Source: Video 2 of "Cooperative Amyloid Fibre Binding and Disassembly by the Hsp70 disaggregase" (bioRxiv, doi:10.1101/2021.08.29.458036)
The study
The authors use atomic force microscopy (AFM), electron microscopy, fluorescence microscopy and binding assays to study how a set of human chaperones acts on amyloid fibres of α-synuclein, the protein that aggregates in Parkinson's disease. All is done in vitro with purified proteins; there are no cells.

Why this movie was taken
It is one of the time-lapse AFM recordings of individual fibres (the movie for Figure 1B). Preformed fibres are adsorbed on mica, and the remaining surface is coated with a PEG-PLL polymer to limit non-specific protein sticking. Imaging is in liquid. Hsc70, DNAJB1 and Apg2 with ATP are injected at time zero; the on-screen label "+Hsp70/40/110" refers to these three. There is no fluorescence: colour is height above the passivated mica, from black (0 nm) to white (26 nm in the figure). Single panel; clock in hours:minutes:seconds, negative before injection, running from -00:13:00 to 02:50:04. Frames are about 1-3 min apart. Scale bar 250 nm (from the figure legend).

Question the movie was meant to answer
What, if anything, happens to individual α-synuclein fibres over time after the chaperones and ATP are added?

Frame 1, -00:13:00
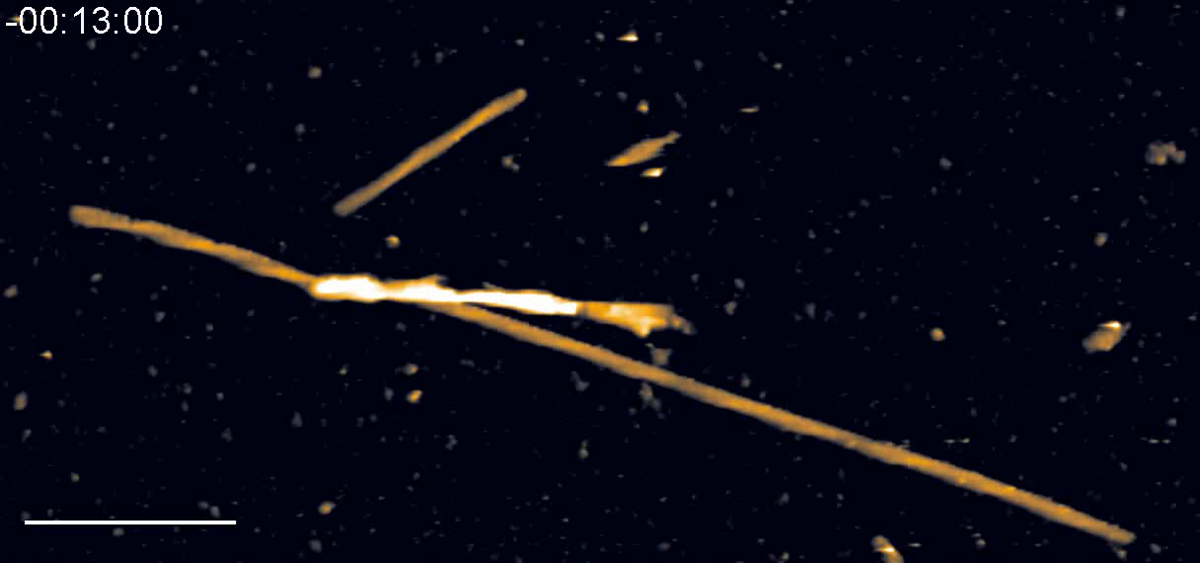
The α-synuclein fibres here are bare amyloid, before any chaperone has been added. In such fibres, thousands of monomers stack into cross-β sheets held by hydrogen bonds and packed side chains, while their disordered tails project as a flexible coat. That packing makes spontaneous loss of subunits very slow, so dismantling normally needs an energy source.

The chaperones about to be injected can supply it. From other work, DNAJB1 binds the fibre and recruits Hsc70, stimulating its ATP hydrolysis so that it clamps onto α-synuclein; Apg2, an Hsp110, exchanges ADP for ATP and lets Hsc70 release and rebind. Crowded Hsc70 is thought to pull on the fibre. The experiment asks whether this shortens, breaks or depolymerises individual fibres.

At present the long fibre, about 1.3 µm, runs unbroken between two defined ends, and a separate short one measures about 250 nm. Both have fairly even height, with mild undulation that may reflect protofilament twist. A third, taller and irregular assembly overlies part of the long fibre, probably a stacked or bundled fibre lifted off the mica, with a ragged end. The small particles around them could be fragments, oligomers or surface residue; height alone cannot identify them. This single frame sets the baseline but cannot yet prove stability.

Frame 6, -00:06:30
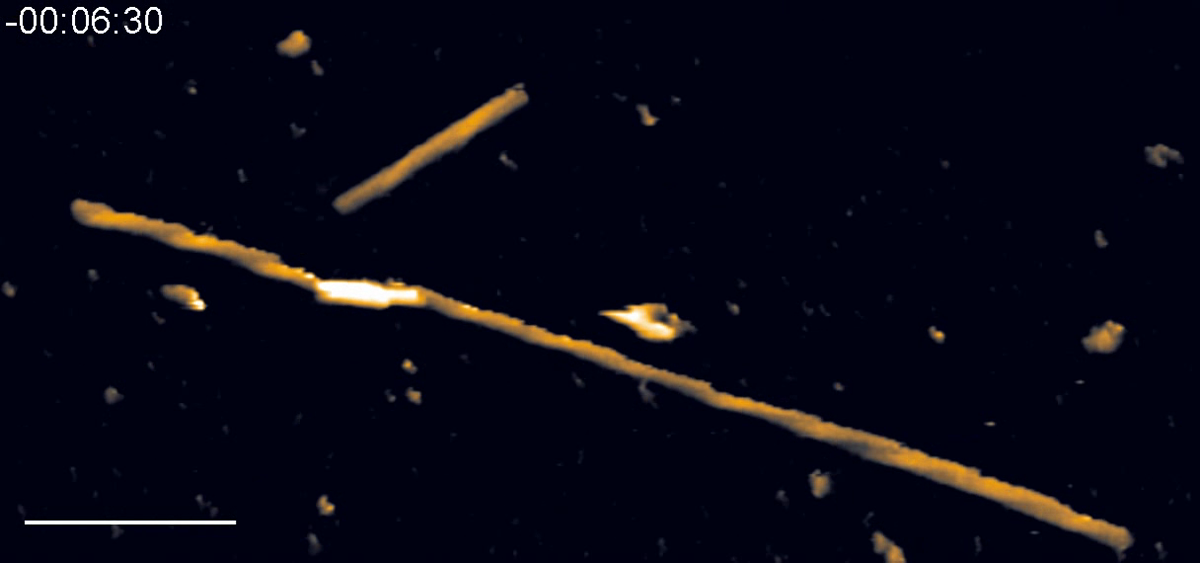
The two well-adsorbed α-synuclein fibres hold together without chaperones: over six and a half minutes the long and short fibres keep their lengths and both ends, with no gap opening, as expected if subunit loss from the cross-β core is slow. That makes a baseline for them, though a short one.

The taller assembly lying over the long fibre does come apart. A gap opens in it by -00:11:42, then between -00:10:24 and -00:07:48 most of its middle disappears (the image stamped -00:09:06 repeats the scan before it), leaving a stub of about 120 nm on the fibre and a separate clump. Chaperones and ATP are absent, so this is not disaggregation. Raised, poorly anchored material was probably broken or swept away by the scanning tip, or detached by itself; the long fibre beneath is intact. Only the firmly attached fibres can therefore be trusted to report chaperone action, and the stub's height cannot.

The clearer undulation along the fibres fits their twist, but probably reflects changed tip contact rather than remodelling.

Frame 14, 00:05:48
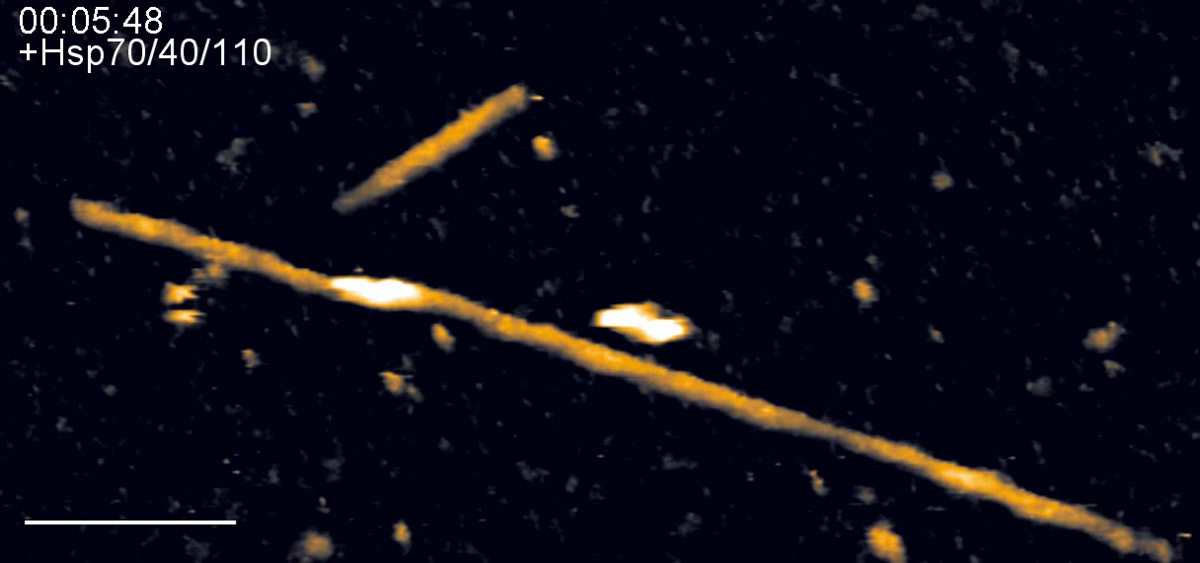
The chaperones have reached the α-synuclein fibres and are probably loading onto them, with no clear disassembly yet. At 00:01:57, the first view after injection, both fibres look much as before. From 00:03:14 they become broader and then taller, in uneven patches: the middle of the long fibre rises first and the stretch toward its far end by 00:04:31, while a lower stretch between them gains nothing. Width varied between scans before injection, so the height gain is the better evidence. Patchiness could mean that DNAJB1 and Hsc70 cluster, each bound chaperone favouring more nearby, but height cannot tell the proteins apart. The stub on the long fibre was already this tall before injection, so it says nothing about loading.

Small particles on the mica increase over the last baseline scans but hardly exceed the first ones, so they are weak evidence for adsorbed chaperones.

Both fibres remain unbroken. Low material lies just beyond the far tip of the long fibre, as a separate particle at 00:04:31 and touching the tip by 00:05:48. The tip keeps its place, so adsorbed chaperone or aggregate is likelier than a loosening end. The lag suggests chaperones must assemble before any extraction.

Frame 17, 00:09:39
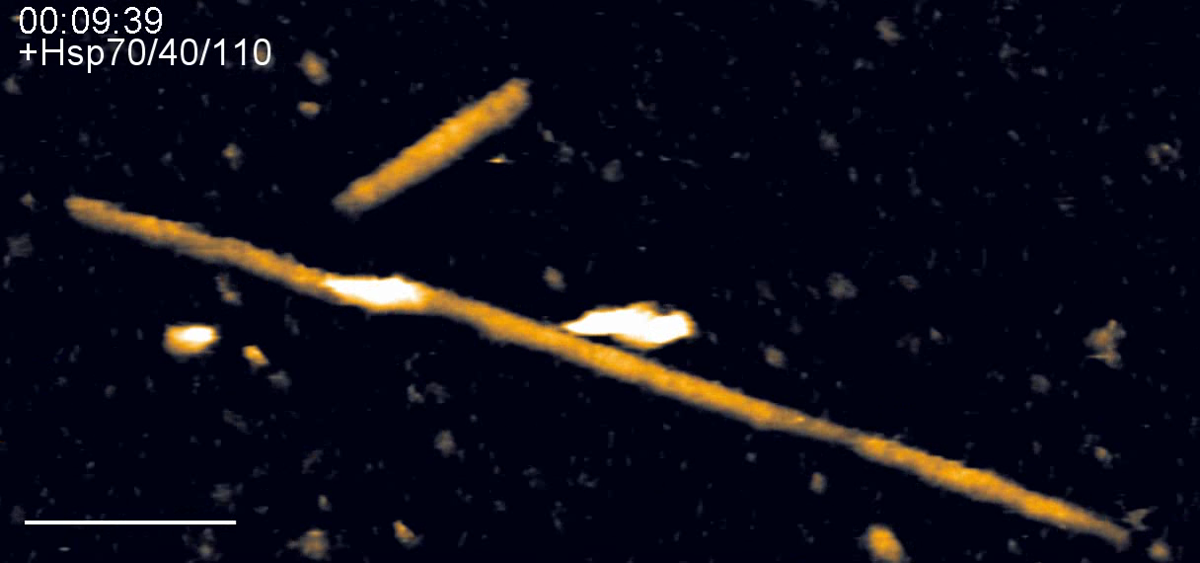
The chaperones are probably still loading onto the α-synuclein fibres, without yet breaking or clearly shortening them. The short fibre shows this best: its lower end was low and tapered at 00:05:48, but by 00:09:39 the fibre is broader and more evenly tall at an unchanged length of about 250-260 nm. That fits DNAJB1 and Hsc70 filling in along the side, though height cannot identify them and tip contact may add some width.

On the long fibre the coat remains uneven. The low stretch toward its far end persists, and from 00:08:22 the taller segment beyond it starts abruptly, as might happen if binding spreads in clusters. It could also be a weak point, but the fibre is continuous.

The material at the far tip parts from the fibre again as a small particle, leaving a clean end in its old place. Loosely adsorbed material therefore explains it better than unravelling.

The tall clump briefly reaches the fibre, then partly withdraws, probably because it is poorly anchored.

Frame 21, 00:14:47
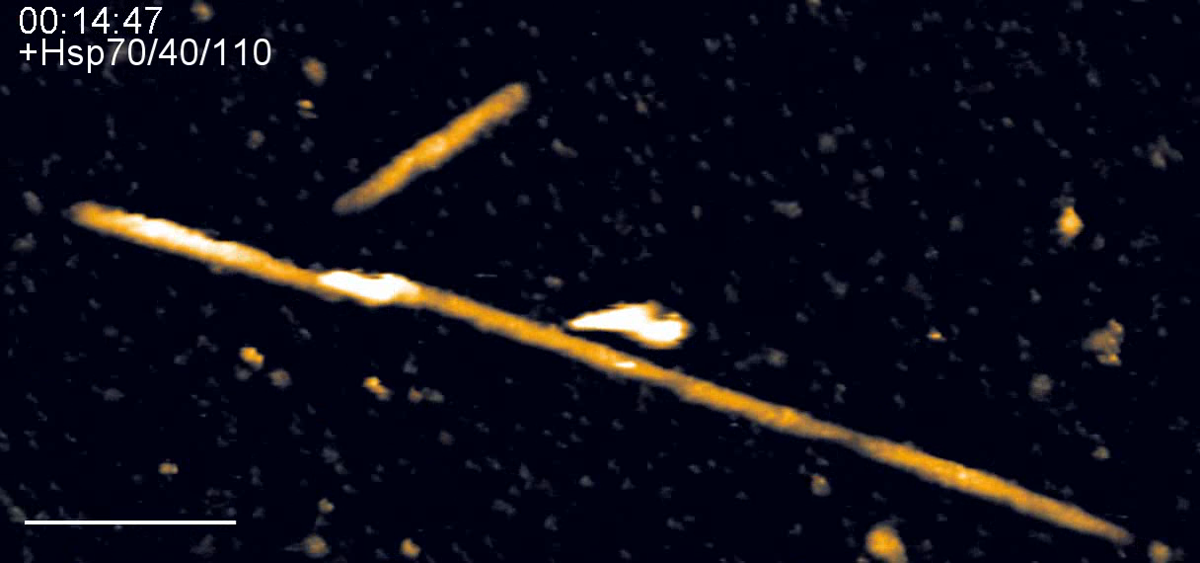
Chaperones are probably now clustering densely on one part of the long α-synuclein fibre. Near its tip on the side of the attached stub, a roughly 150-200 nm stretch begins to rise at 00:12:13, and by 00:14:47 much of it reaches the top of the height range. The rest of the fibre gains far less, and the low stretch toward the far end persists, so a general change in tip contact is unlikely. A local pile-up fits cooperative loading, in which DNAJB1 recruits Hsc70 and bound chaperones favour more nearby. Local lifting from the mica could also add height.

Neither fibre breaks or shortens, so binding still precedes any visible extraction. The short fibre rises modestly in its middle, but its lower end stays low. It had already narrowed at 00:10:56, so its breadth at 00:09:39 was probably mostly tip contact rather than even filling.

More small particles appear on the mica from 00:13:30, probably adsorbed chaperones. A taller isolated particle vanishes after 00:12:13, probably swept off or detached.

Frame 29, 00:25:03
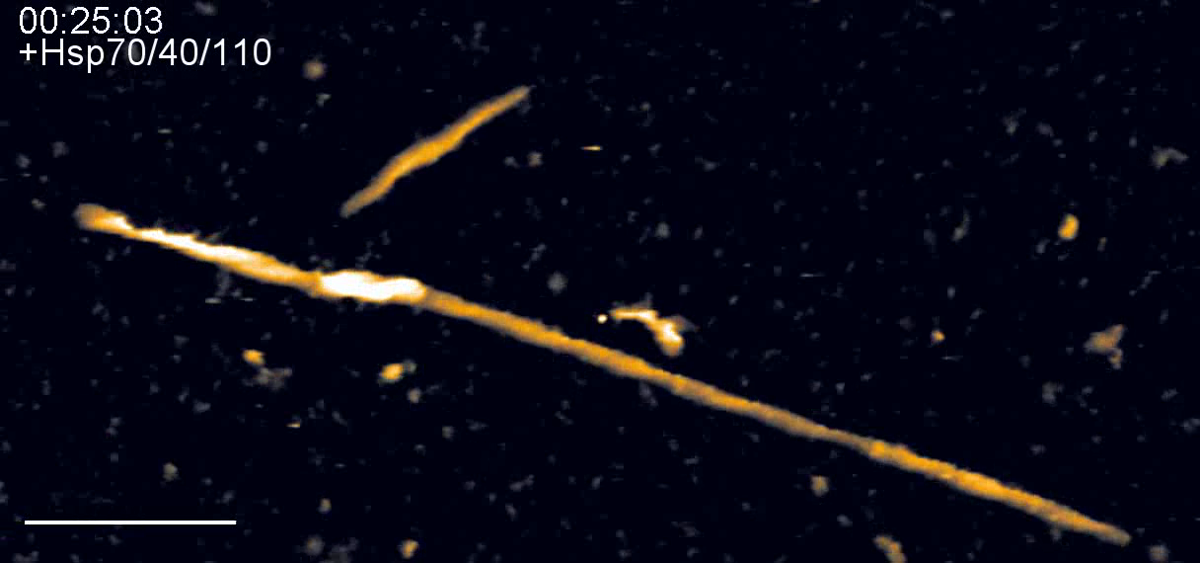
The chaperones appear to hold their dense cluster on one end of the long α-synuclein fibre: it grows about 45 nm further inward by 00:16:04, then stops spreading, and neither fibre breaks or shortens over these ten minutes. The low stretch toward the far end persists, so binding probably stays locally cooperative.

Within the cluster, the crest turns jagged and streaked at 00:19:55, broadens at 00:21:12, then is streaked again. By 00:25:03 the last few tens of nanometres form a lower knob beyond a slight step. Loosely held chaperones or a partly lifted end could explain this; it could precede extraction but does not show it. A tall particle appears near this end only at 00:21:12, at the place of the one lost after 00:12:13, so the tip probably records a loosely held particle only some of the time.

All fibres look thinner from 00:22:29, so tip contact, not subunit loss, is the likely cause. The loose clump shrinks overall while flicking toward the fibre, so tip damage or detachment could explain its loss as well as chaperones.

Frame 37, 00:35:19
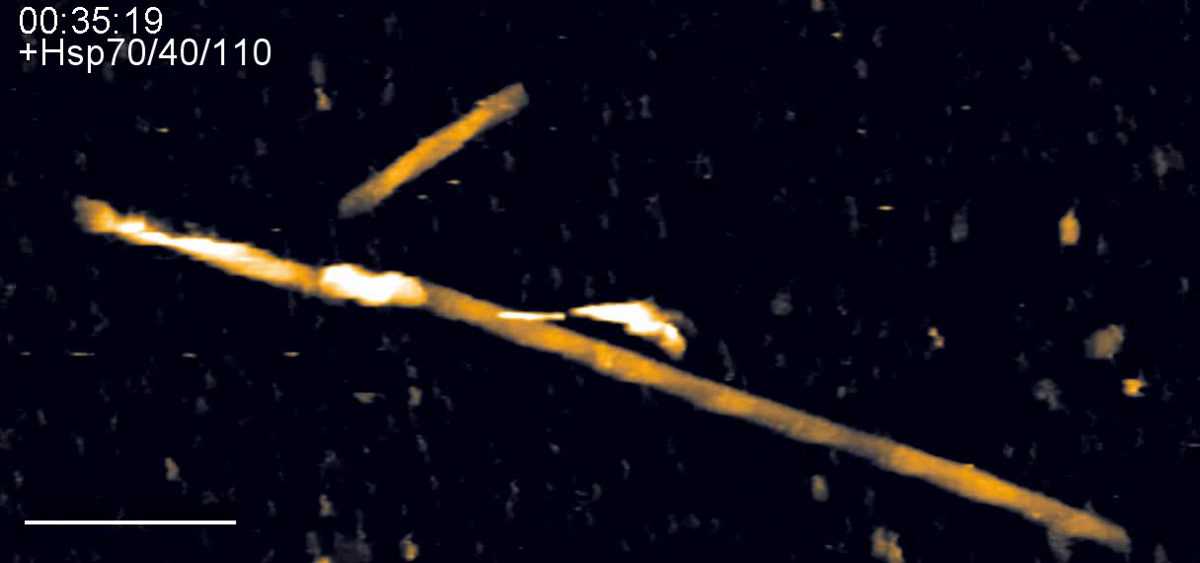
The α-synuclein fibres still resist disassembly half an hour after the chaperones arrived, but the tip beside the dense cluster now proves mechanically unstable. The stretch just behind its knob is a thin, streaked neck by 00:27:37, partly refills, and at 00:30:11 roughly 65 nm is almost missing, leaving a ragged tip piece. Continuity returns by 00:31:28, the neck thins again at 00:34:02, then fills. Extracted monomers could hardly rebuild that length in just over a minute, so this is probably a poorly anchored segment lifting or swinging under the scanning tip. Chaperone crowding may have loosened it from the mica or weakened its core, but the frames cannot separate these.

The short fibre keeps its length, and the long fibre's low stretch persists. Both broaden together as background particles smear, a tip effect rather than new binding.

The loose clump regrows and reaches across the long fibre by 00:35:19, so its earlier shrinkage was largely movement or poor tracking rather than lasting loss. Two particles beside this end of the fibre shift and vanish, probably detached or swept away.

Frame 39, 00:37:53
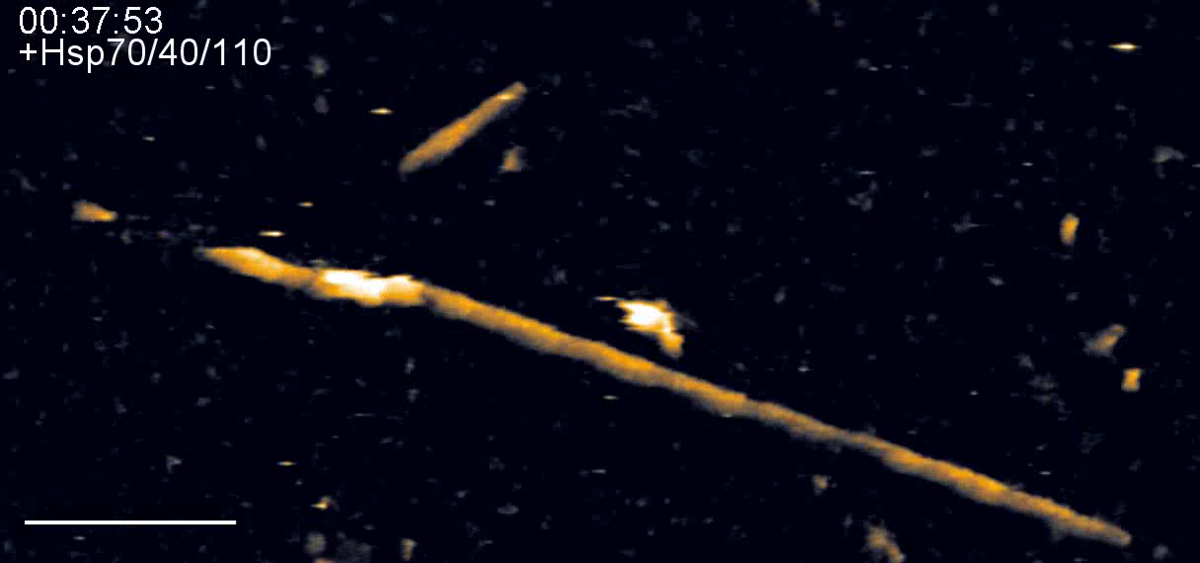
Chaperone-driven disassembly has probably begun, with both α-synuclein fibres losing length within one to two scans. The short fibre is clearest: its low, tapered lower end recedes by about 25 nm by 00:36:36 and then some 60 nm more, leaving about 170 nm while the opposite end stays put. Fibres also look thinner, but tip contact cannot account for this much loss in length. Loss from one end suggests that Hsc70 extracts monomers in a rapid run once that end destabilises, although breakage is possible; a new particle beside the fibre is of unknown origin.

The long fibre stays continuous at 00:36:36, then loses about 110 nm within its dense cluster by 00:37:53, leaving a small tip piece in place. The earlier gap here refilled, so permanence is unproven, but simultaneous loss from the well-adsorbed short fibre makes purely mechanical instability less convincing than I suggested. Probably the core gave way under crowded chaperones, and subunits left from the exposed end. The far end remains intact.

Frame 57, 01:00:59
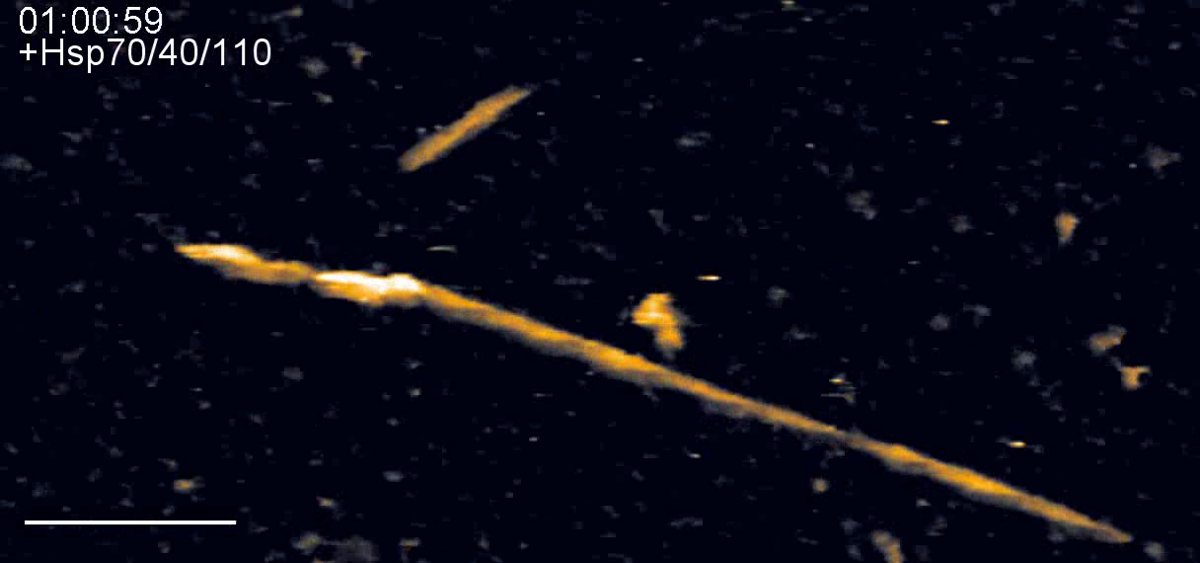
The chaperones' burst of disassembly has stalled: the short fibre stays near 170 nm, the long fibre's far end holds, and little or nothing more is lost in 23 minutes. The long fibre's tip piece is gone by 00:39:10, either dismantled or detached, and the gap behind it does not close again. This makes true loss likelier than a segment swinging under the scanning tip.

Swinging does happen, though. At 00:39:10 almost all of the remaining end segment, some 130 nm between the new end and the old stub, is reduced to thin streaks along the scan direction, yet by 00:40:27 it is back at full width. Monomers could hardly rebuild it in 77 s, so the segment was probably loose and moving, and a gap seen here in only one scan is not disassembly.

The new end then shifts by roughly 10-30 nm beneath a tall crest, with faint haze just beyond it, so it is probably still partly lifted or carrying chaperones. The stub behind it also stays tall, but it was so before injection and does not report binding. Probably a rare local loosening of the core must start each run, which halts when stably packed subunits are reached.

The loose clump becomes lower and smaller overall, though its changing shape leaves real loss uncertain.

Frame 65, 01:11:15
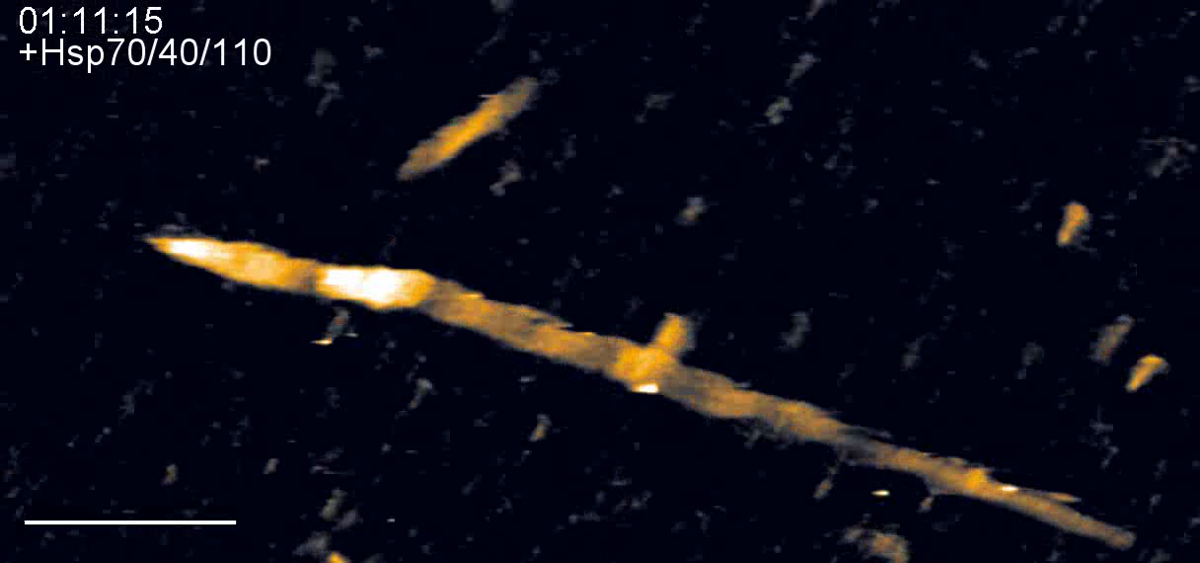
The chaperones remain stalled on the α-synuclein fibres, with no new run of disassembly over these ten minutes. The short fibre keeps both ends, and the long fibre stays continuous with its far end in place, so the exposed ends left by the earlier burst seem stable even with chaperones and ATP around.

The old stub on the long fibre is unsteady: its side toward the shortened end is low and narrow at 01:07:24, recovers at 01:08:41, drops again at 01:09:58 and is back by 01:11:15. Overlaid material shifting under the scanning tip is likelier than extraction and rebuilding. The shortened end appears about 30 nm further out, but both fibres and background particles broaden and smear in the last two scans, so tip change probably explains much of this and the apparent thickening, rather than regrowth or binding.

The loose clump shrinks and ends against the fibre. Beside it, a short stretch of the fibre is wider and taller from 01:07:24, with a sharp step at its edge from 01:08:41 that was not there before. It could be captured clump material, a local chaperone cluster or a weakening of the fibre.

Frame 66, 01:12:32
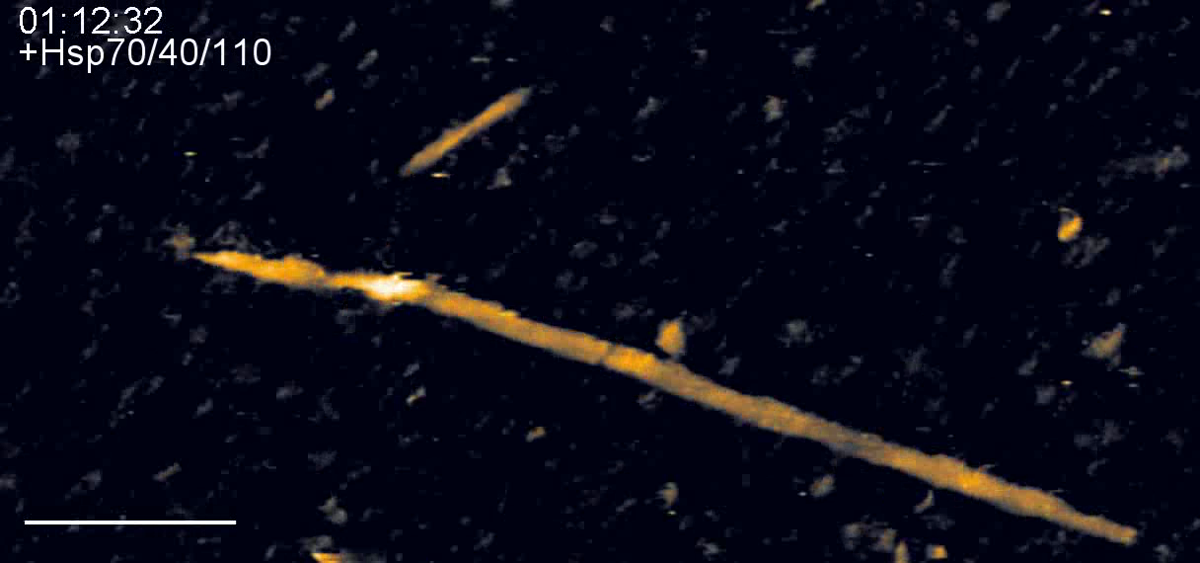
The long α-synuclein fibre may be losing material again at its exposed end, though one scan cannot confirm it. That end lies about 60 nm further back and no longer carries its tall crest; only a low particle remains where it had reached, perhaps released fibre, chaperone or surface residue. Every structure narrows at the same time, so the tip is probably sharper, but the short fibre's apparent shortening of about 20 nm, split between its ends, and the unchanged far end of the long one suggest that this explains only part of the retreat. Because the end had already been shifting by tens of nanometres, movement of a lifted segment remains as likely as Hsc70-driven extraction.

The old stub narrows but stays tall beside a thinner, unbroken neck. The clump now stands clear of the fibre, yet the raised stretch beside it remains, and a fine crease crosses the fibre at its edge. The sharper tip may simply reveal it. It could be the border of bound chaperone or clump material, or a weak point in the fibre.

